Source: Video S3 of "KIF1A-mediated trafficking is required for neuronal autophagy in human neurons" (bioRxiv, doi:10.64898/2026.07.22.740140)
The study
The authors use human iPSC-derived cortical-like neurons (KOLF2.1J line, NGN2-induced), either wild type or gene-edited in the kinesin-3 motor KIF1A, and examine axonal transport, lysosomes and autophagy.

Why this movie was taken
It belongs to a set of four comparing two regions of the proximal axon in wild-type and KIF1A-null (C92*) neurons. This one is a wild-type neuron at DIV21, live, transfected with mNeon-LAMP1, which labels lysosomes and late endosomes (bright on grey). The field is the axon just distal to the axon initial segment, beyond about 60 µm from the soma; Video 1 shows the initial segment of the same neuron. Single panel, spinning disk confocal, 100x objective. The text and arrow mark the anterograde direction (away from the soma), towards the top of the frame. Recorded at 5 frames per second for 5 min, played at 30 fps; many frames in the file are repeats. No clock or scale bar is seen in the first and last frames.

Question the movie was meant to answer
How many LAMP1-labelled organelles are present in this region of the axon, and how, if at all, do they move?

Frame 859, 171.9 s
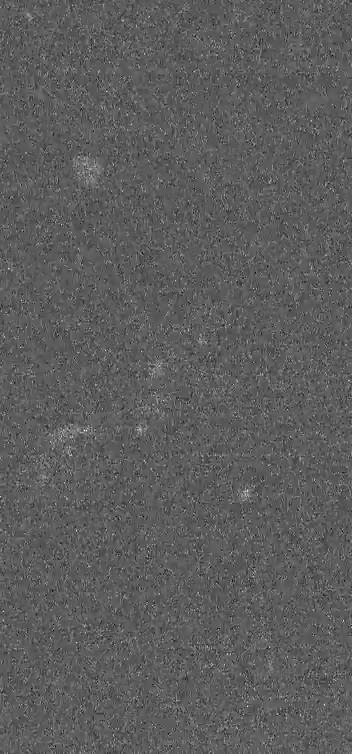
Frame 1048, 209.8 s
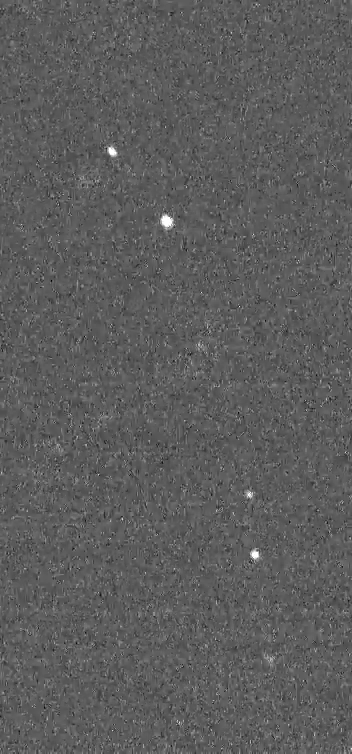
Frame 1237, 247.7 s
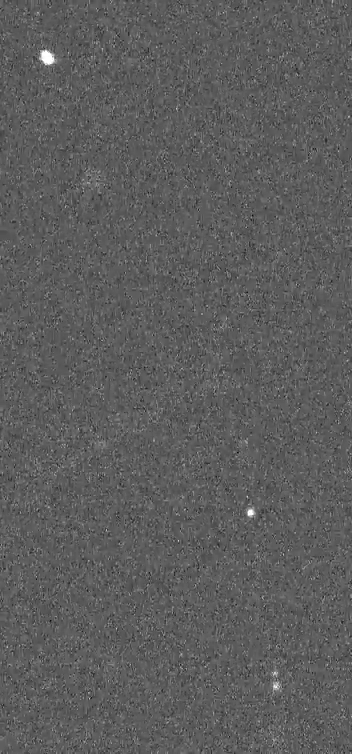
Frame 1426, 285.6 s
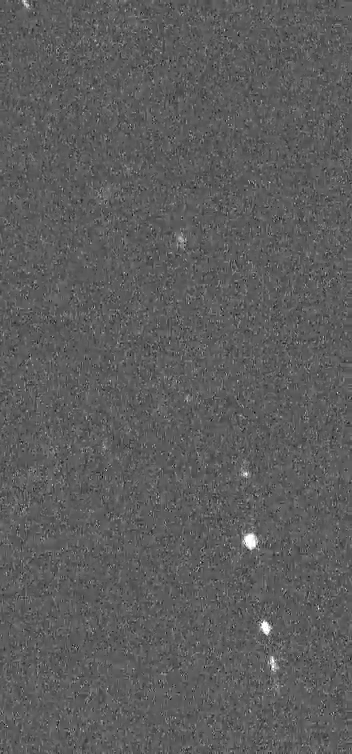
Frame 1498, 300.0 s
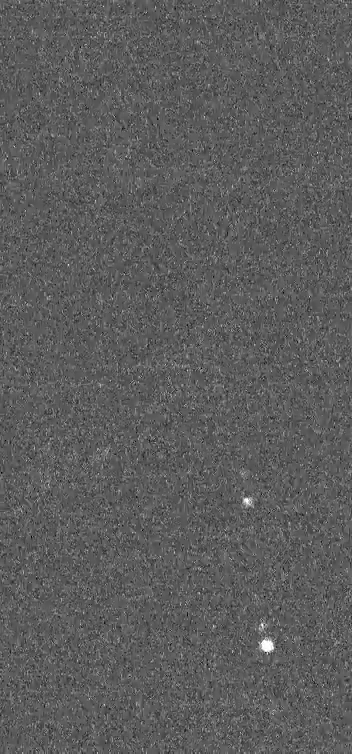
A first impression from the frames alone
A compact LAMP1 organelle gives way to a string of dimmer pieces, possibly axonal lysosome tubulation or fission. Seen: at 265.5 s a compact organelle lies just distal to a tight proximal pair. By 274.1 s it is no longer distinct. An elongated, slightly curved signal and at least two small dim puncta lie in line further out, with two spots still in the pause stretch. At 282.8 s an elongated body has small puncta on both sides. More items are visible than before, and dim carriers then move outward. Inference: an organelle may stretch and split into small outgoing carriers. Established: lysosomes can tubulate and divide, and ER contacts have been linked to lysosome fission near the axon entrance. The notes read this as a cluster loosening, which is still possible, as is entry from the soma side.

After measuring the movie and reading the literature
Apparent lysosome break-up is mostly crossing axon traffic
What looked like one lysosome breaking into a string of pieces is mostly separate organelles crossing this stretch of axon, although that lysosome does end about 40 per cent dimmer and the loss of one small piece cannot be ruled out.

The tests this claim needs are a trace of every piece at full frame rate and a check that signal is conserved. The first could not be run: two of every three frames are missing. The second came out mixed. Over the whole stretch signal is not conserved; around the compact organelle alone it is flat within error.

Lysosomes and late endosomes run both ways along this wild-type axon, pausing and passing. The first reader saw a compact organelle at 265 s, a string of dimmer items at 274 s and an elongated body between puncta at 283 s. Those stills are described fairly, but they do not show one organelle's fragments.

Five new items make up the string. I could link 3 of 5 to other sources: one arrived from the soma side, one is best traced to a body leaving the proximal cluster, and one first appeared beside a large organelle coming from the distal side. Two of 5, both dim and stationary, switch on between kept frames and are untraced. At 283 s the elongated body is heading towards the soma, past these two, which were already still. The tight pair also became three just after signal appeared on its soma side, with a 48 per cent rise in that region. Total signal in the stretch rose 57 per cent. The first reader had named such a rise as the refutation.

The compact organelle itself is less clear. It blurs, then a spot about 17 pixels further out carries on. I infer this is the same organelle; the published kymograph draws a continuous, dimming track. I first read this as blur alone, but apertures show a lasting 40 to 44 per cent loss. Faint signal appears distally at that moment and the local sum is unchanged. One shed piece would explain this. So would a change of depth, or the departure of a dim neighbour that was already there. I give the shed piece 18 per cent. No bridge is seen, and cause and mechanism are untested.

The paper uses this movie for density and direction; Fig. S2C plots it without comment on division. Lysosome fission in the neuronal soma is known from PMC8302662, and crossing LAMP1 traffic in axons from PMC9718525. Separate puncta also meet, overlap and part in the initial-segment movie of this neuron.

Verdict for this one event: mostly crossing traffic read from sparse stills. Tubulation or break-up into a string is not supported; a single shed piece stays open.

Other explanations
1. The compact organelle sheds one piece at about 266-268 s (about 18%). For: lasting 40-44% loss, faint distal signal at the same time, flat local sum. Against: no bridge seen; a dim companion at S 658-660 and a dim punctum at S 550-568 were already there and both stop being distinct at about this time, so either could supply the distal signal; axial movement would also dim one spot in an optical section.
2. Break-up into the whole string (about 2%). Against: 57% more signal, 2 soma-side arrivals, 3 of 5 items linked elsewhere. The 2 untraced puncta could be deposited pieces; nothing tests this.
3. Loosening of a cluster alone (under 5%): one body does leave at 1342-1348, but arrivals are measured.
4. Global focus or compression change: the proximal spot stays bright throughout 1342-1384, so no global change; local depth change is not excluded.

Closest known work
PMC8302662 (opened passages), nearest: LAMP1/SirLyso imaging shows lysosome budding and fission in the neuronal soma, promoted by ER tubules at a pre-axonal region. Same: LAMP1, live 300 s. Differs: soma, lysosomal activity probe, events counted. What is left as new: nothing demonstrated; only a possible single shed piece beyond the initial segment.
PMC9718525 (opened passages): LAMP1 organelles move both ways, pass and pause in axons in vivo, the ordinary behaviour that fits here.
PMC11300884 (opened passages): longer endosomal tubules without atlastin-1; not an axonal LAMP1 event.
PMC5412567 and PMC12459091: search abstracts only.

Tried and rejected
Constant Gaussian signal as evidence for pure blur: rejected after apertures showed a real fall. Base rate of dimming: 63 peak-halvings in 319 steady spot-frames, but these overlap and mix with departures, so this did not separate blur from fission. Per-position background subtraction gave noisy totals. Position-dependent brightness was not decisive. Cluster fission at 1339-1348: the earlier spots (about 5.0k and 2.9k) roughly match the body that leaves (8.2k, then 5.2k) plus the spot left behind (1.7k, then 2.4k), so division is not needed. Stepping every original frame could not be done.

